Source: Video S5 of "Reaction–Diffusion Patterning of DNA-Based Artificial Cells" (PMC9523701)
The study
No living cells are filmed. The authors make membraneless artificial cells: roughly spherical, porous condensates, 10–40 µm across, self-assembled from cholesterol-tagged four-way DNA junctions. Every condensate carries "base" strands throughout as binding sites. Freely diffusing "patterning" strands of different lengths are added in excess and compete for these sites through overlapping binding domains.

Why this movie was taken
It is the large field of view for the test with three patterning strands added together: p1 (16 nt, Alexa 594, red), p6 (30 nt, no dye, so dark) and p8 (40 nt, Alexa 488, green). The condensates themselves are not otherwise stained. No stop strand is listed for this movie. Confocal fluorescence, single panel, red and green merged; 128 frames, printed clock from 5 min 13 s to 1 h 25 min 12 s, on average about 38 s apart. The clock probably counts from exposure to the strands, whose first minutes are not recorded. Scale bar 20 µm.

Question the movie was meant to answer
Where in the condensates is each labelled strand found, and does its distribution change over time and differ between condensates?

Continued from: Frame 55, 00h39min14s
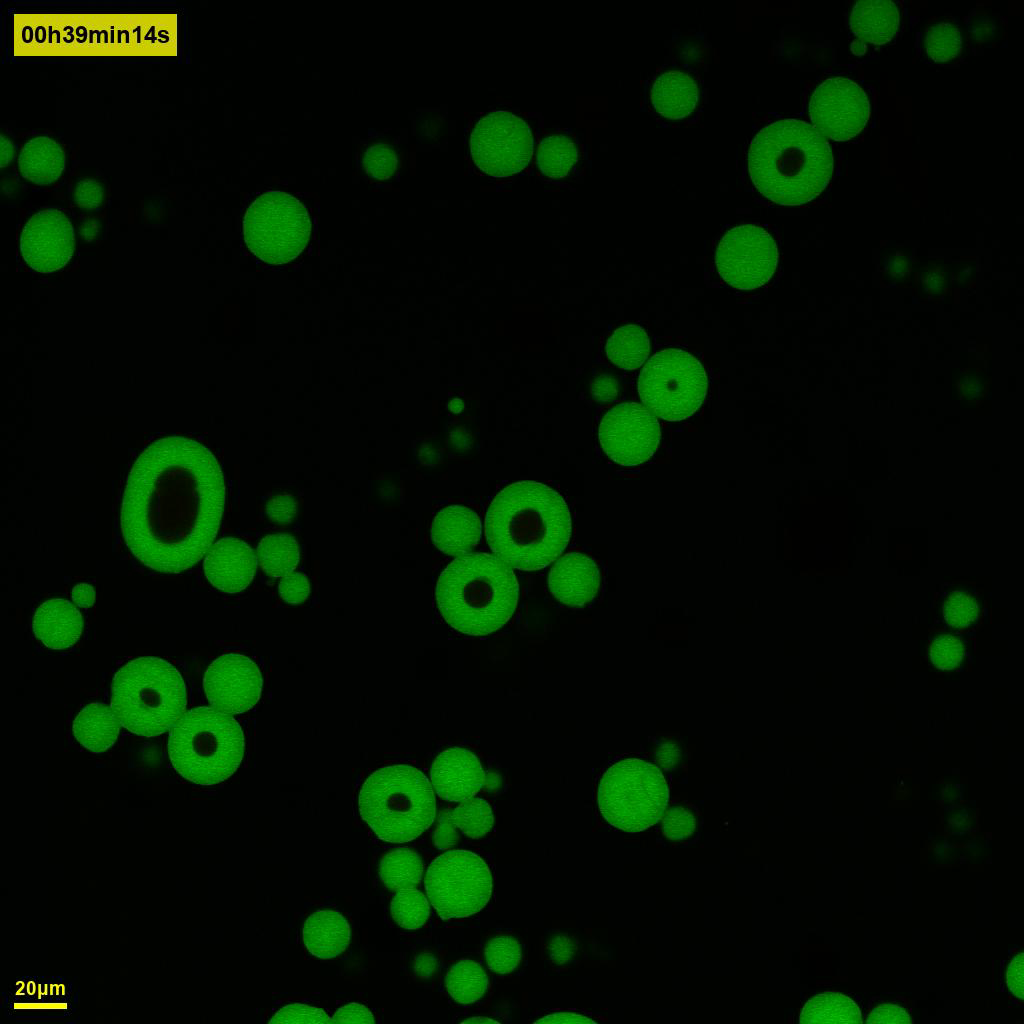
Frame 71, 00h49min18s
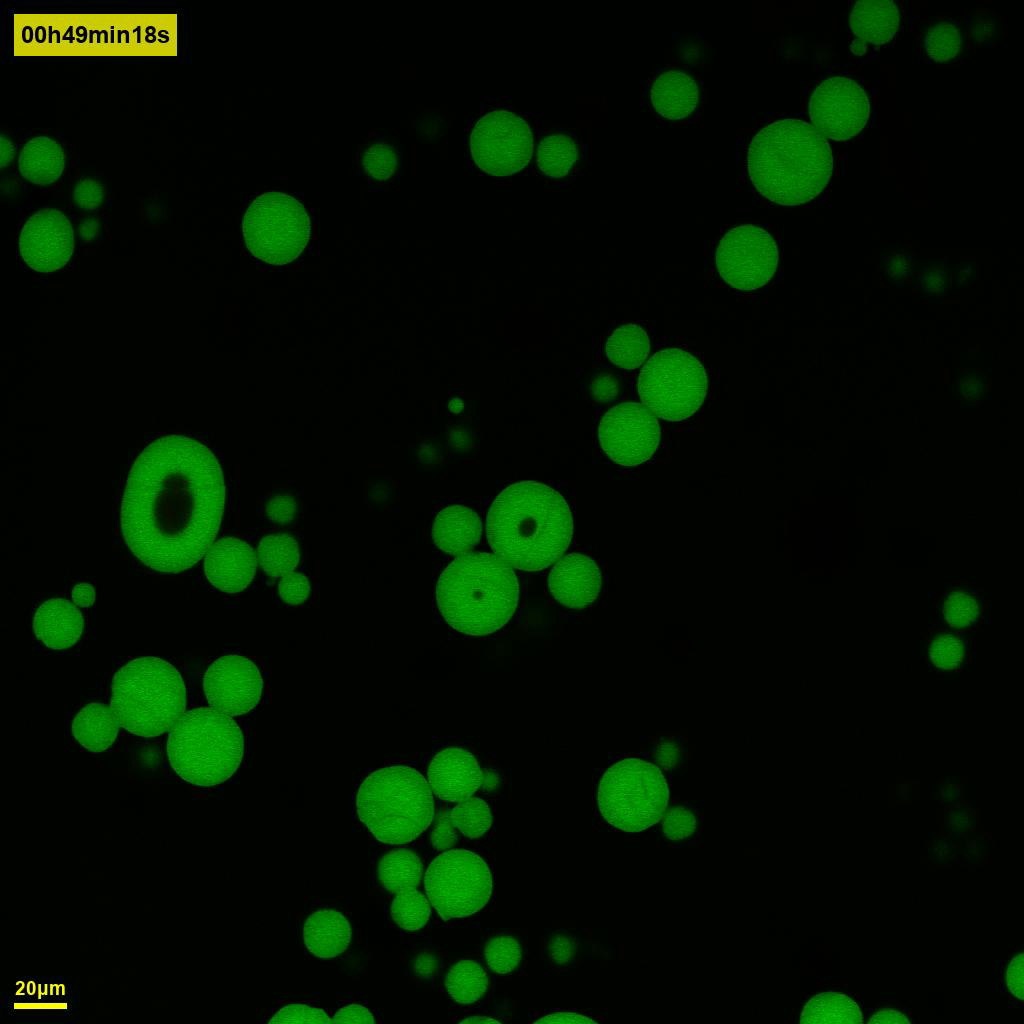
The condensates are finishing the exchange in favour of p8, with only the largest still holding the presumed p6. The straggler in the upper trio fills by about 42 min. The spheres near 30 µm across then close between roughly 44 and 48 min, the two touching lobes of the lower-left chain about three minutes apart. The large upper-right sphere fills at about 47 min, while two in the central cluster keep small cores, although one of them is slightly narrower. It also lost p1 ahead of the central cluster, so both fronts probably face the same constraint: crowding by neighbours or a difference in true size, rather than something peculiar to one strand.

The p8 front covers the last 3.5–5.5 µm of radius in the spheres that close, about 3–4 µm in the central pair, but only 2–3 µm in the giant oval, as convergence on a shrinking core would predict. The oval's core is now notched near one end, where a faint line crosses the surrounding p8, so p8 probably enters faster along a seam in the network there.

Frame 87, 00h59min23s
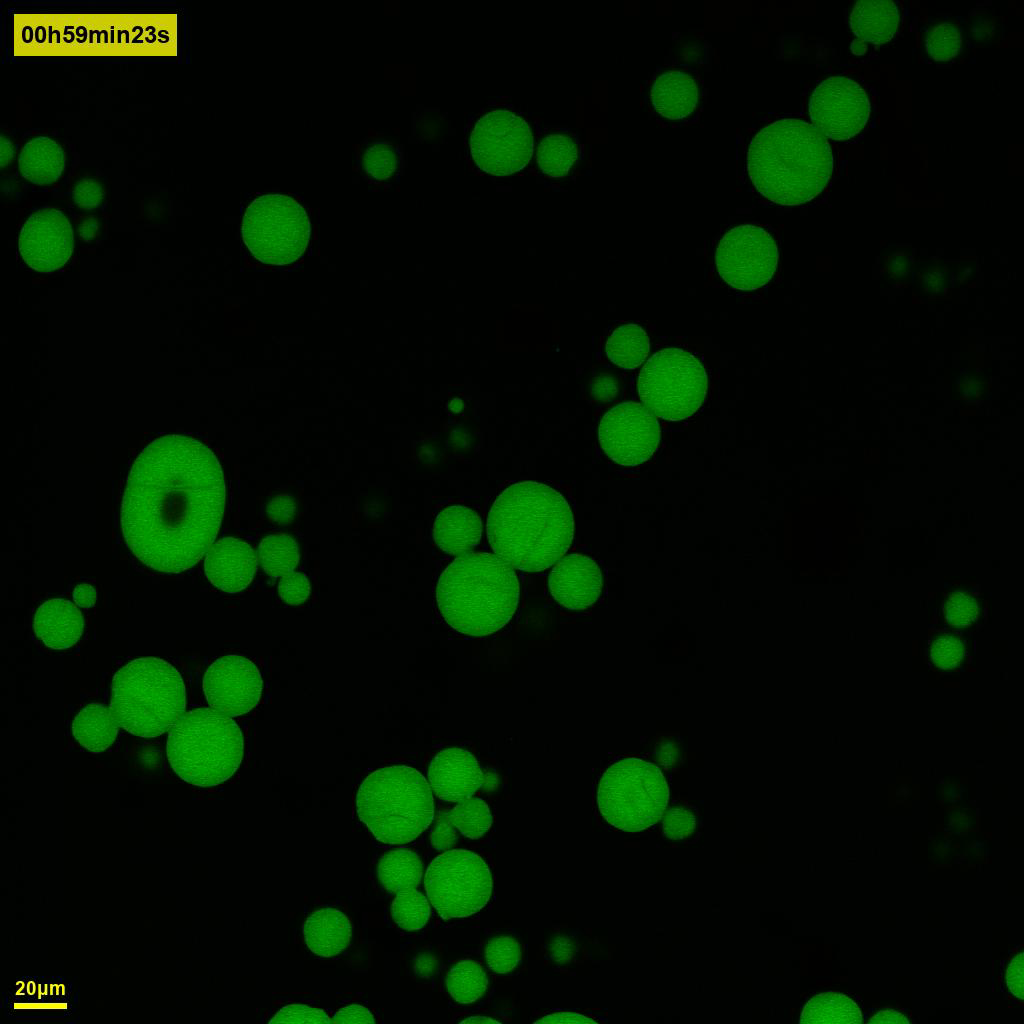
The condensates have all but completed the switch to p8, and the giant oval is now the only whole body in view still holding a dark, presumably p6-rich core. In the central pair, the lower sphere fills by about 51 min. The upper one, which began with the wider core, shrinks to a faint speck by about 55 min and is filled by about 56 min. Crowding therefore delayed p8 there at most, without blocking it.

In the oval, p8 advances about 3 µm from each side but roughly twice that from the notched end. At about 51 min a thin p8 bridge spans the core exactly at the line that crosses the oval, and the outer part it cuts off is now only a dim patch. p8 therefore gets in faster along this line, probably because a crack or old fusion seam lets strands through. The line itself looks thin and dark where p8 has filled both sides, as a narrow gap with few binding sites would. Similar fine lines cross several filled spheres without stopping p8 from reaching both sides.

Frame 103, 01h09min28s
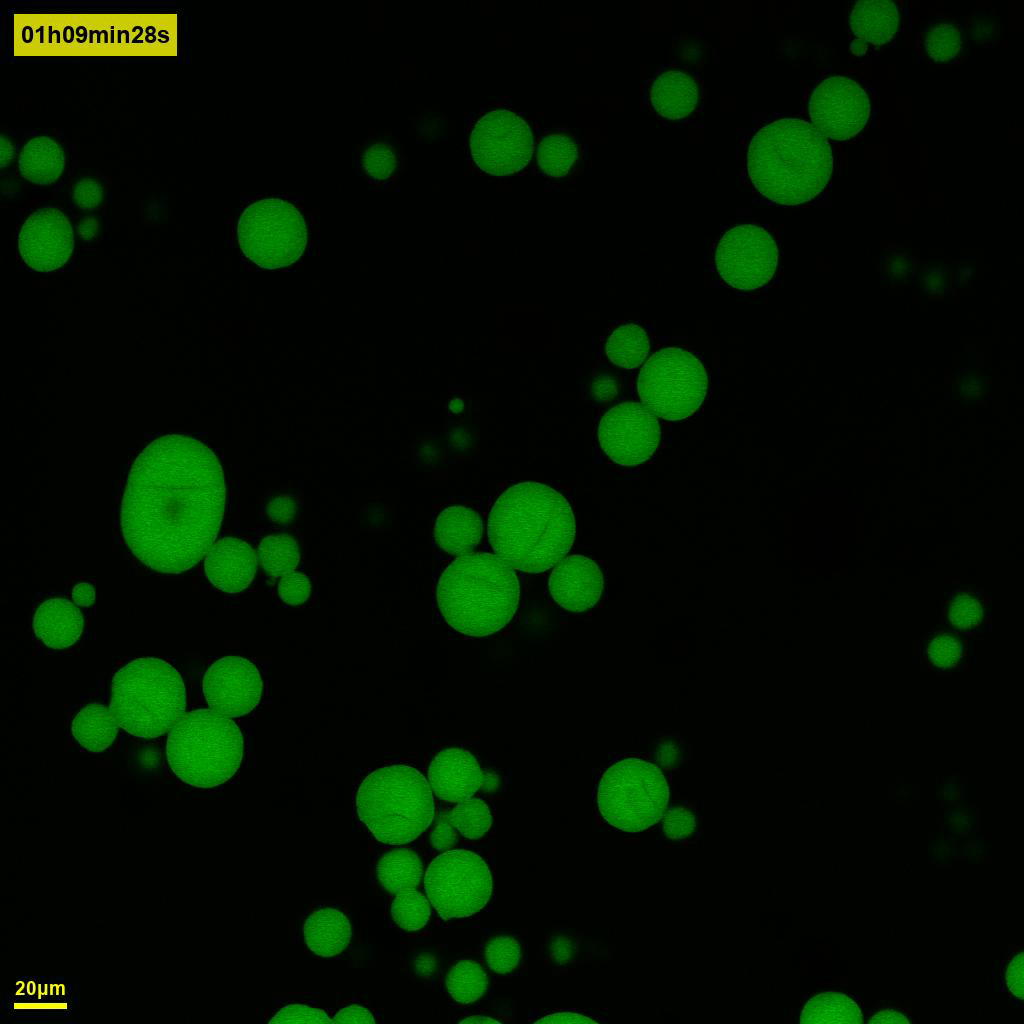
The giant oval is losing its last p8-poor core, bringing the takeover close to completion in every whole body in view. The dim patch cut off near the seam fades within the first few minutes. The main core narrows from roughly 10 by 14 µm to a faint smudge about 8 µm across, and in the later minutes it fills in place more than its edge moves. The p1 core ended in the same way, as expected once the incoming front is about as wide as the core it is closing on. p8 is probably replacing the last p6 there, more than 40 minutes after p1 left.

The oval's thin line stays dark while p8 fills both sides, as do similar lines in the other large spheres. They are therefore more likely narrow gaps or seams with few binding sites than p6 awaiting displacement.

The filled condensates keep a uniform p8 signal and no p1 returns, so p8 occupancy looks stable on this timescale.

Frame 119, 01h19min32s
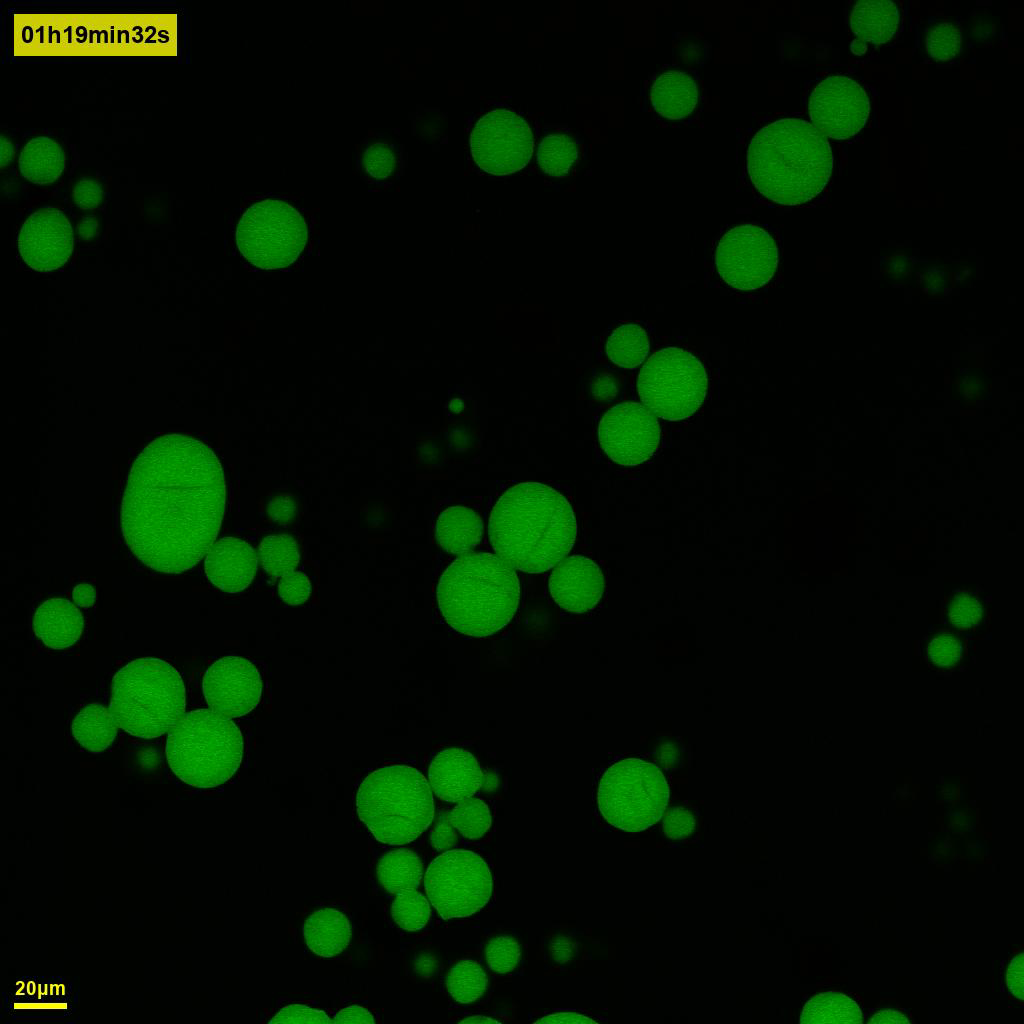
The condensates have completed the exchange: p8 now occupies every whole body in view. In the giant oval, the last p8-poor smudge fades in place and is gone by about 1h16min, probably as p8 evicts the final p6 at the centre. Filling to the same even signal supports temporary occupancy by p6, though p6 itself was never imaged.

The filling times, roughly 24 min at 18 µm across, 37–41 min at 27 µm, 44–47 min at 30 µm, 47–54 min at 32–34 µm and 75 min for the 39 by 53 µm oval, rise with width to a power of about 1.3, more gently than the square. In the largest spheres p8 kept moving in at about 0.2–0.3 µm per minute while their cores were still wide, without the slowing expected if inward diffusion through a thickening shell alone set the pace. The step that limits p8 is therefore not settled; release of p6, or competition with strands on their way out, may contribute. Near-constant fronts are known from other DNA condensates, but those swell and loosen as strands invade (PMC12373509).

The oval's seam stays dark with p8 on both sides, as expected for a structural gap. No p1 returns, so with p8 in excess the concentric pattern was transient and p8 dominance is probably the equilibrium.

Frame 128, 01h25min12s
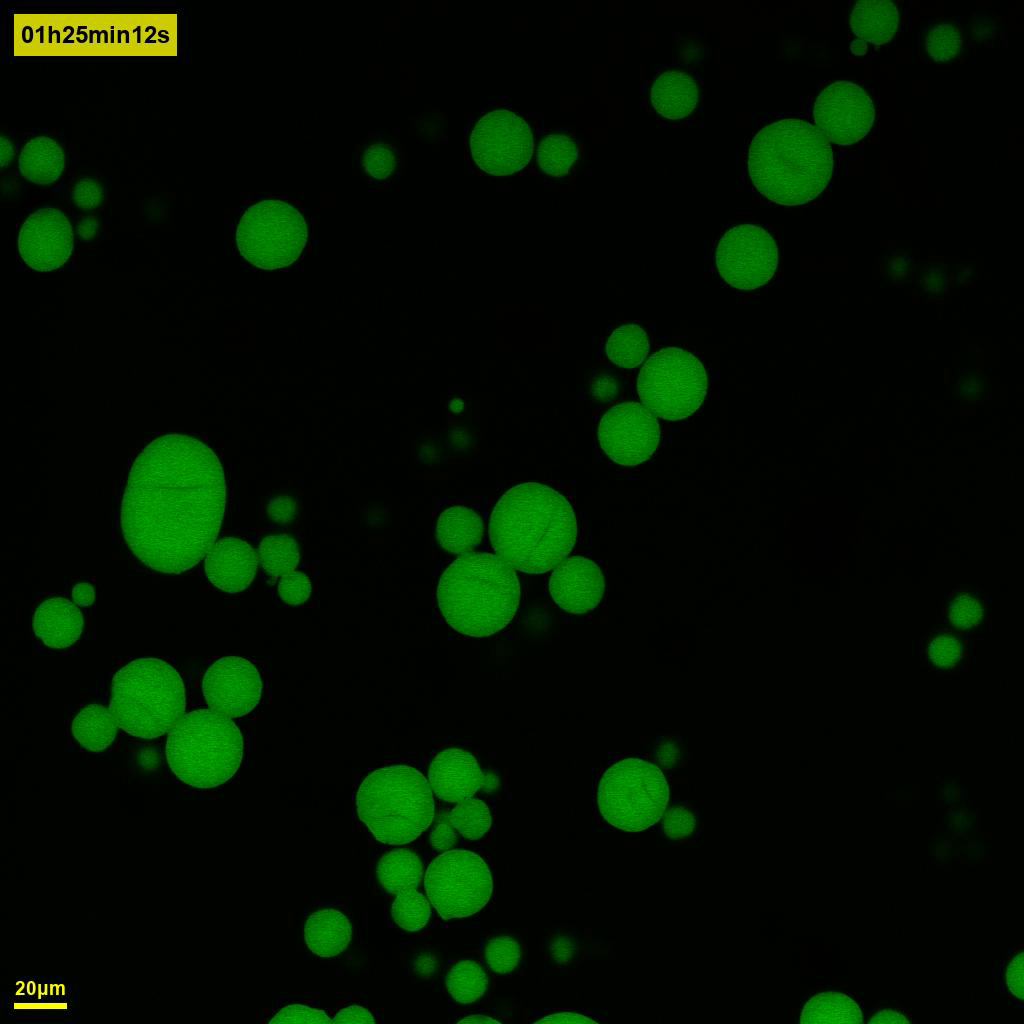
The condensates stay in their final state for the last six minutes. p8 remains evenly distributed through every whole body, from the smallest to the giant oval. No dark p6-like zone reopens and no p1 returns, so p8 probably holds nearly all accessible base sites. Bound and free p8 may still be swapping, but that exchange would be invisible because both carry the same dye. The steady pattern fits equilibrium but cannot prove it, and with no stop strand listed, nothing was there to halt the contest at an earlier, layered stage.

The fine dark seams persist, again as expected for gaps in the network.

The smaller sphere of the upper-right pair shifts by about 3 µm around its larger partner between roughly 1h21min and 1h23min, then stays put, with both still touching. p1 ran through their neck at 5 min, but the neck has since narrowed from about 10 to 8 µm and the two centres have moved roughly 1 µm apart. The bond between them therefore seems to have loosened with time and is now yielding enough to pivot, although passing flow could have supplied the push.

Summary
Base strands throughout each porous DNA condensate offer fixed binding sites, and patterning strands diffuse in to compete for them. Short p1 penetrates fastest but binds over the fewest bases; longer strands probably evict it by strand displacement. At 5 min, p8 forms a thin outer shell around a p1 band, separated by a dark gap probably held by undyed p6. p1 in the field peaks at about 8 min and reaches the last cores by about 13 min, when small condensates have already lost it. It then shrinks to central discs, is nearly gone by 22 min and vanishes from the giant oval at about 27 min. p8 advances more slowly, probably replacing p6: spheres about 27 µm across fill by 37–41 min, those near 33 µm by 47–54 min, and the oval by about 75 min. Filling time rises with width, but less steeply than its square, so diffusion alone may not set the pace. p8 then remains evenly distributed until 1h25min.

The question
The movie answers clearly for the labelled strands. p8 starts as an outer shell (5 min) and spreads inward to fill every whole body. p1 starts as an inner band, fills cores, contracts to central discs (13 min) and disappears (before 29 min). Condensates follow the same sequence at different speeds, mainly according to size: at 29 min small ones are full of p8 while large ones are still rings, and at 59 min only the oval keeps a dark core. Crowding or section depth may explain exceptions. The answer is only partial for mechanism: p6 is inferred from darkness, and the first five minutes are missing. Two companion movies of the study help. Without p6, p8 meets p1 directly with no dark gap, which supports p6 as its occupant. With the stop strand, layers last for hours, so the pattern here probably fades because exchange is never halted.

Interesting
1. The p8 front does not slow down. In the largest spheres it advances about 0.2 µm per minute at first and nearly 0.3 later, while the core is still wide; diffusion through a thickening shell should slow it. Release of p6 may set the pace. I am fairly sure of the speed, not the cause. Test: p8 alone against p8 with p6, at matched concentrations and sizes.

2. Fine dark seams guide p8. In the oval a p8 bridge splits the dark core along its seam; in the lower cluster a seam meets a dent in the outline. They could be old fusion boundaries or cracks. I am confident they are there, less so of their origin. Test: label the network before adding strands and follow seams in 3D.

3. Joined bodies loosen while barely swelling. From 5 to 85 min widths of free spheres change by at most about 2% and joined pairs lengthen by 2–3%, yet most measured necks narrow by roughly 20–40% and centres part by up to 5%. Strand uptake might weaken contacts; moderate confidence for the parting, low for the cause. Test: pull pairs apart with micropipettes before and after p8 loading.

